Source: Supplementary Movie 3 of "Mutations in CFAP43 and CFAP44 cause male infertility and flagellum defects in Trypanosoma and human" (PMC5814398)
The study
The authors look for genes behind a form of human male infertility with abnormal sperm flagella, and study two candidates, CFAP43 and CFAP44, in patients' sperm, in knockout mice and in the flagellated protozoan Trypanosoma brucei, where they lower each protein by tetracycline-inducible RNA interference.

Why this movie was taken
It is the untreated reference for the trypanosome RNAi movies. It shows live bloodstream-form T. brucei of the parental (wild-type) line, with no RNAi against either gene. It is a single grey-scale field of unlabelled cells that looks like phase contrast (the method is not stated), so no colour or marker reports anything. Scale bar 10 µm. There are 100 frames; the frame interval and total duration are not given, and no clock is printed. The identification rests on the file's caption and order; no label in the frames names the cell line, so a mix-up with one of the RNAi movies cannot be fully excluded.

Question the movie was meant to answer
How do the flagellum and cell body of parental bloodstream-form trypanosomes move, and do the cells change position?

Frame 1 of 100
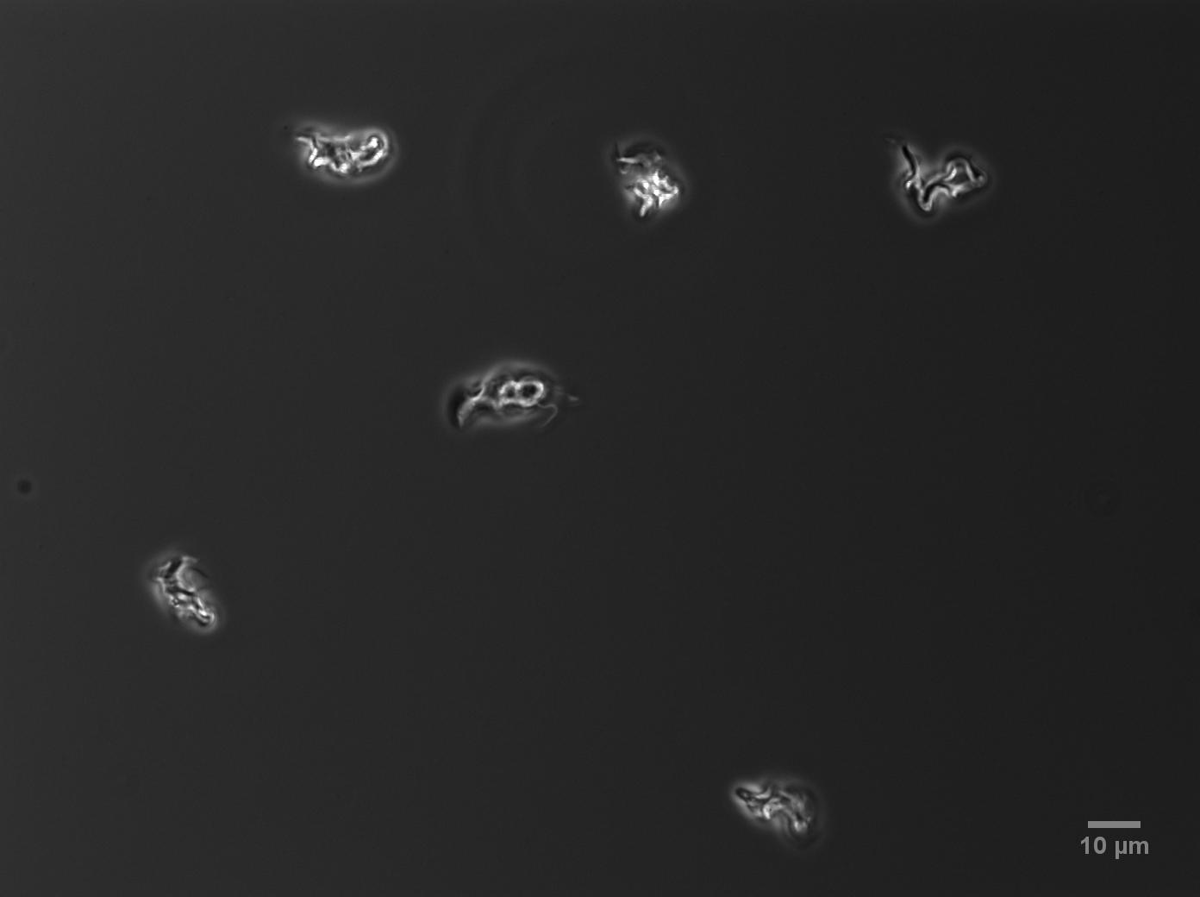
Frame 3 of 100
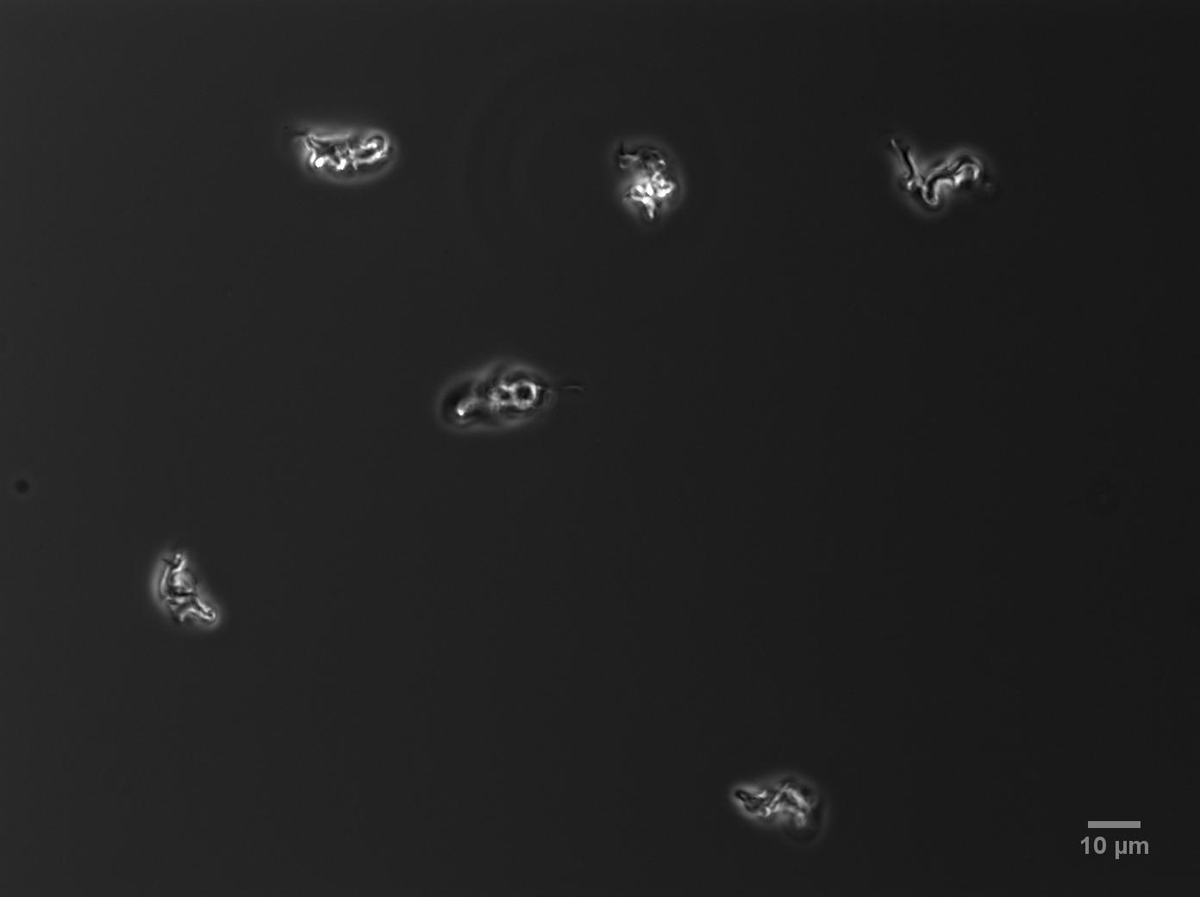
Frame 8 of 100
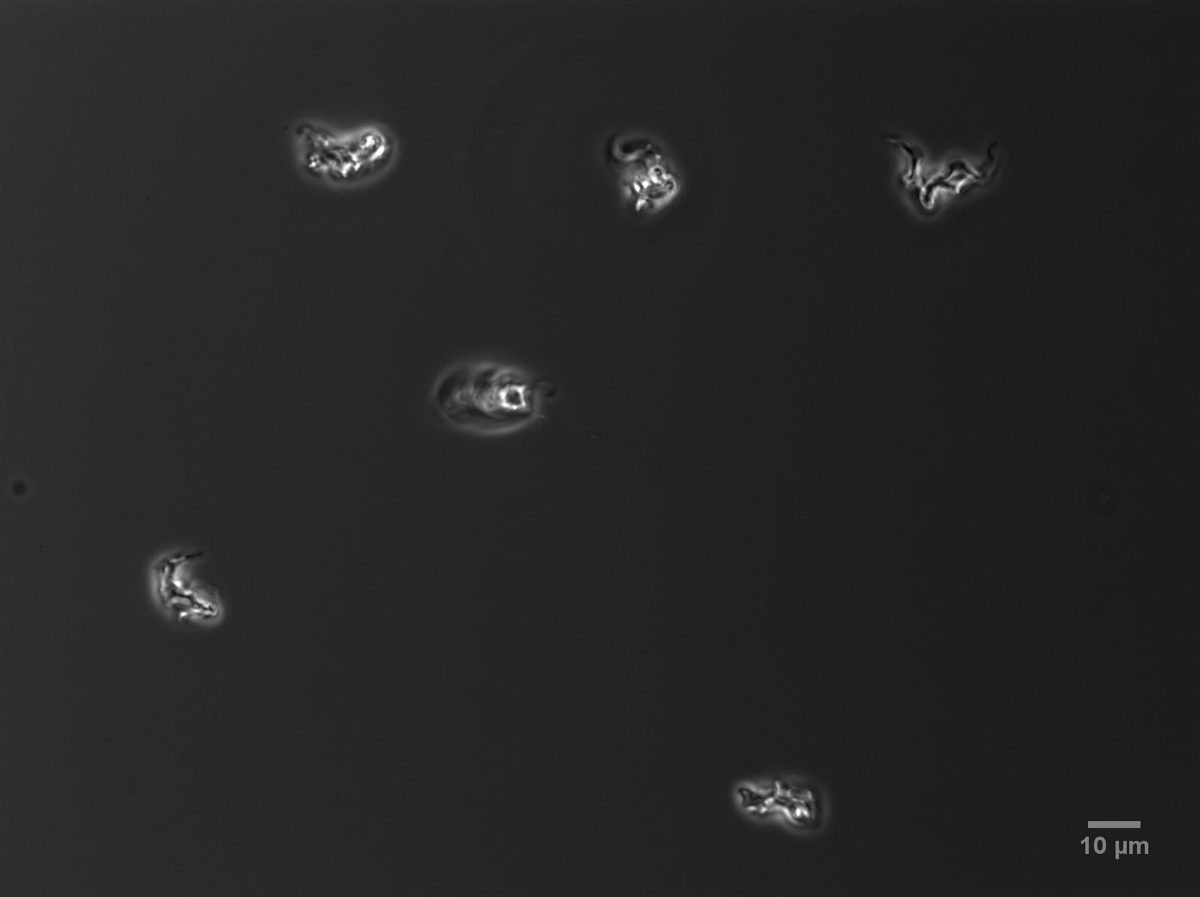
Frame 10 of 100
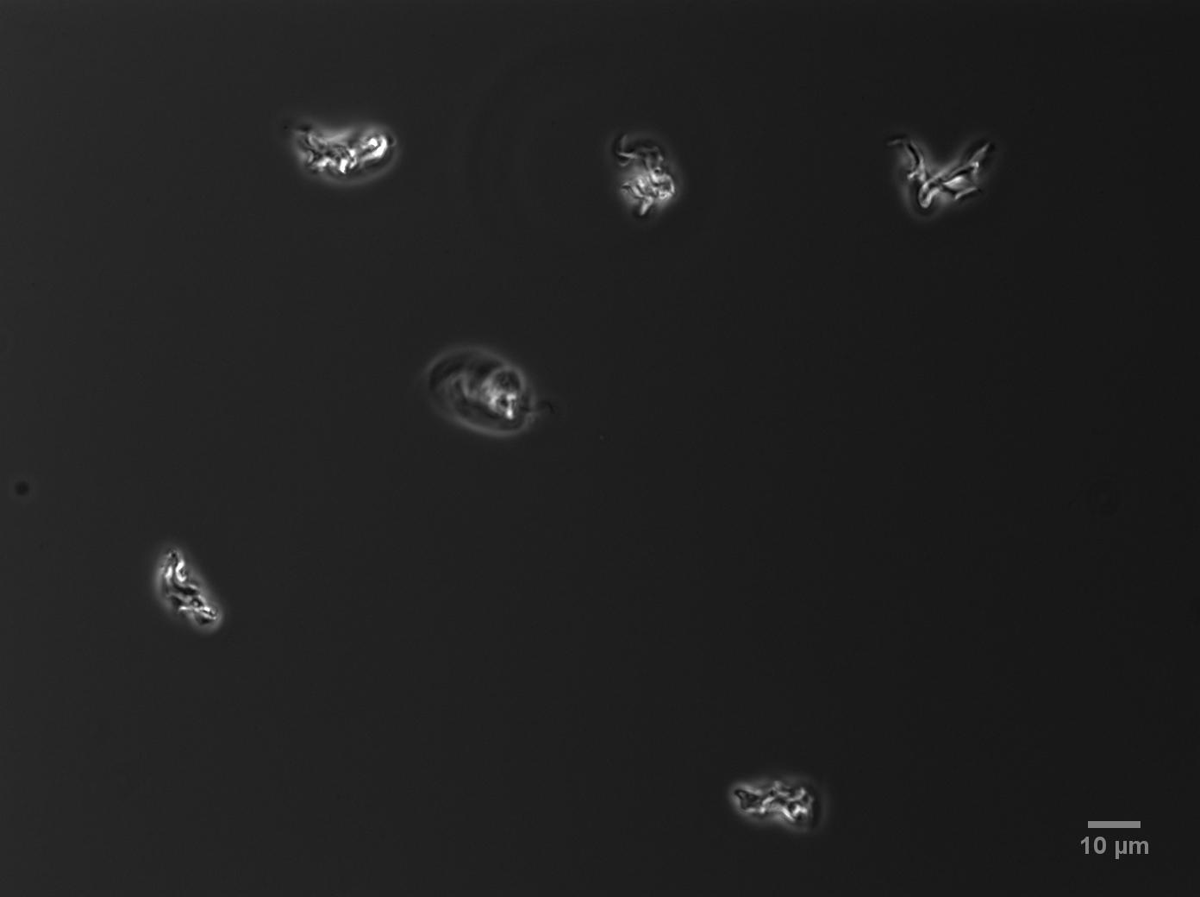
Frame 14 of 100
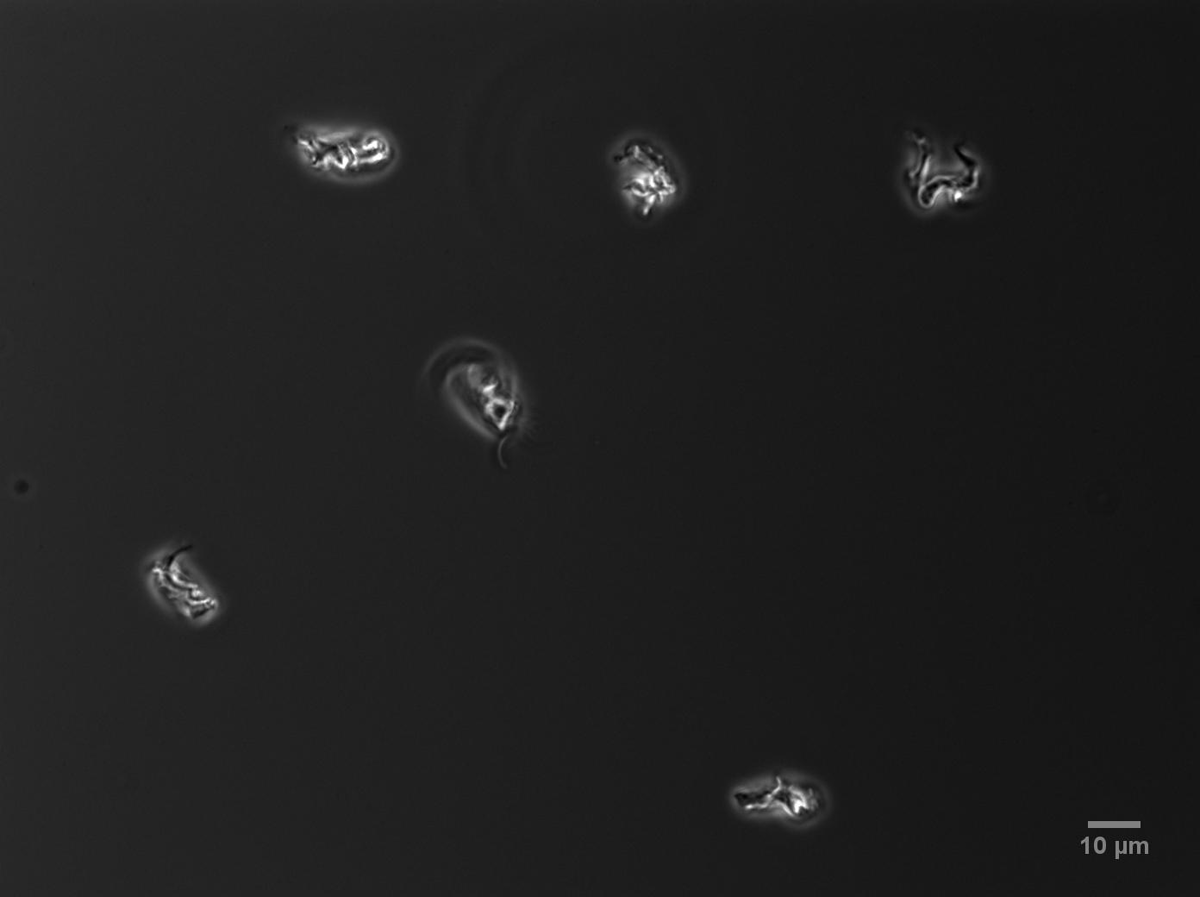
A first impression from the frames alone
Bulky, multi-stranded bodies that look undivided, although the line is captioned parental. Seen: the bodies are broad masses with several parallel strands instead of slender spindles. The central cell shows two fine processes at one end (frame 1), and the V-shaped cell bends at both arms around a fold. Known: bloodstream trypanosomes with defective flagellar motility regulators can fail cytokinesis and become multiflagellate. Inference: these cells probably carry extra flagella, so the file may be a knockdown movie, or the parental culture contains many late dividers. A near-uniform bulky shape in all six cells is hard to explain as chance division alone.

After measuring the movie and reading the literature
"Normal" trypanosome movie is probably a knockdown movie
The movie captioned as normal parasites shows six oversized cells that stay nearly in place, and because four of the paper's other four movie files show a different organism from their captions, it is most probably one of the gene-knockdown movies.

Two things could not be tested: no stain shows how many flagella or nuclei these living cells have, and nothing in the frames names the cell line.

A bloodstream trypanosome is normally a slender swimmer with one flagellum, or two shortly before division (established knowledge; parental dividers in a check have two). The first reader saw something else in this "parental" movie, and that holds: 6 of 6 bodies are bulky and multi-stranded, and none separates in 100 frames. The step to extra flagella is weaker. Two thin processes are clear in 2 of 6 cells, suggestive in 3 and unresolved in 1; no cell clearly shows more than two, so the pixels alone do not exclude dividers.

The other files decide the identity. Those captioned as CFAP43- and CFAP44-RNAi trypanosomes show sperm from the Hamilton Thorne analyser, one sample almost motionless and one swimming, as captioned for Movies 1 and 2. The files captioned as sperm show trypanosomes. So 4 of the 4 other files contradict their captions, and this file's caption cannot be trusted.

Three trypanosome files remain for parental cells and two knockdowns. File "Movie 1" shows mostly slender, vigorous cells; file "Movie 2" and this one show bulky cells. Masked area, halo included, is 3598-5710 px² here (6 cells) against 1634-3399 px² in the slender file (10 tracks). The difference holds at 7 of 7 thresholds (P at most 0.0048), although ranges overlap at two. After drift removal, steps are 1.4-2.6 against 3.9-10.3 px per frame, but net displacements overlap and frame intervals are unknown.

The simplest reading is that the trypanosome set was deposited first: the slender file is parental, and this one is a knockdown (about 93%), CFAP44 if internal order was kept (about 70%). Both are inferences. Some bodies may be incompletely separated clusters, as early in trypanin knockdown.

The biology is already in the paper: abnormal beating, growth arrest and failed cytokinesis giving multiflagellated cells, with four-flagellum knockdown cells at 24 h. Trypanin knockdown gave the same kind of outcome in 2006. What is left as new is only the file mismatch; two searches found no correction, which does not prove there is none.

The practical point is that this file should not serve as a wild-type motility reference until the authors confirm their original file names.

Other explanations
1. Caption correct, parental culture rich in late dividers. For: parental dividers carry two flagella, and no cell here clearly shows more than two processes. Against: 6 of 6 are bulky and 0 of 6 separates; the slender swimmers would then have to be an induced knockdown; 4 of 4 other captions are wrong. About 4%.

2. Optical artefact: defocus, halo or flattening. For: the mask includes halo, the lower-right cell is often blurred, and ranges overlap at 2 of 7 thresholds. Against: the Movie 1 file, with the same image size and scale bar, resolves slender cells; main is larger in 7 of 7. About 1% as the whole explanation.

3. Clusters of incompletely separated cells instead of single undivided bodies. For: phase contrast cannot show a continuous membrane; the Movie 2 file has two bodies joined end to end; trypanin knockdown first gives posterior-joined clusters. Against: Supplementary Fig. 13 shows four flagella with one or two nuclei in one body. About 15% for most of these cells. This is another form of division failure and is compatible with the file being a knockdown.

4. Non-induced RNAi or an unlisted line. Not excluded by pixels, but matches no caption; non-induced lines grow much like parental (Fig. 8m). About 2%.

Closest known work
Nearest: PMC5814398 (source, opened): reports the multiflagellated, cytokinesis-defective phenotype for these knockdowns in fixed cells and EM. Left as new: only the mismatch between files and captions, a correction to the record.

PMC1579245 (trypanin RNAi in bloodstream form, opened at passages): failed cytokinesis, early posterior-joined clusters, later large amorphous multiflagellated masses in phase contrast. Same kind; different gene; clusters within 48 h.

PMC10629824 (ZMYND12/TbTAX-1, opened at passages): states that bloodstream knockdown of motility proteins gives multiflagellated cells; its own knockdown work is procyclic.

PMC6002391 (trypanosome motility and virulence, not opened, abstract opening only): a lead only.

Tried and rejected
Counting flagella per body: strands, edges and halos cannot be separated without a marker; by eye, two processes are clear in 2 of 6 cells, suggestive in 3, unresolved in 1. My first wording that the sizes never overlap was narrowed: they overlap at 2 of 7 thresholds. Motion was re-measured after removing common drift: steps still differ, but net displacements overlap. Speeds in µm/s: no frame interval given. Telling CFAP43 from CFAP44 RNAi by size: P=0.052-1.0 with 4-6 bodies. A check returned no output and was replaced by a check. Early crops cut off cells and were retaken.

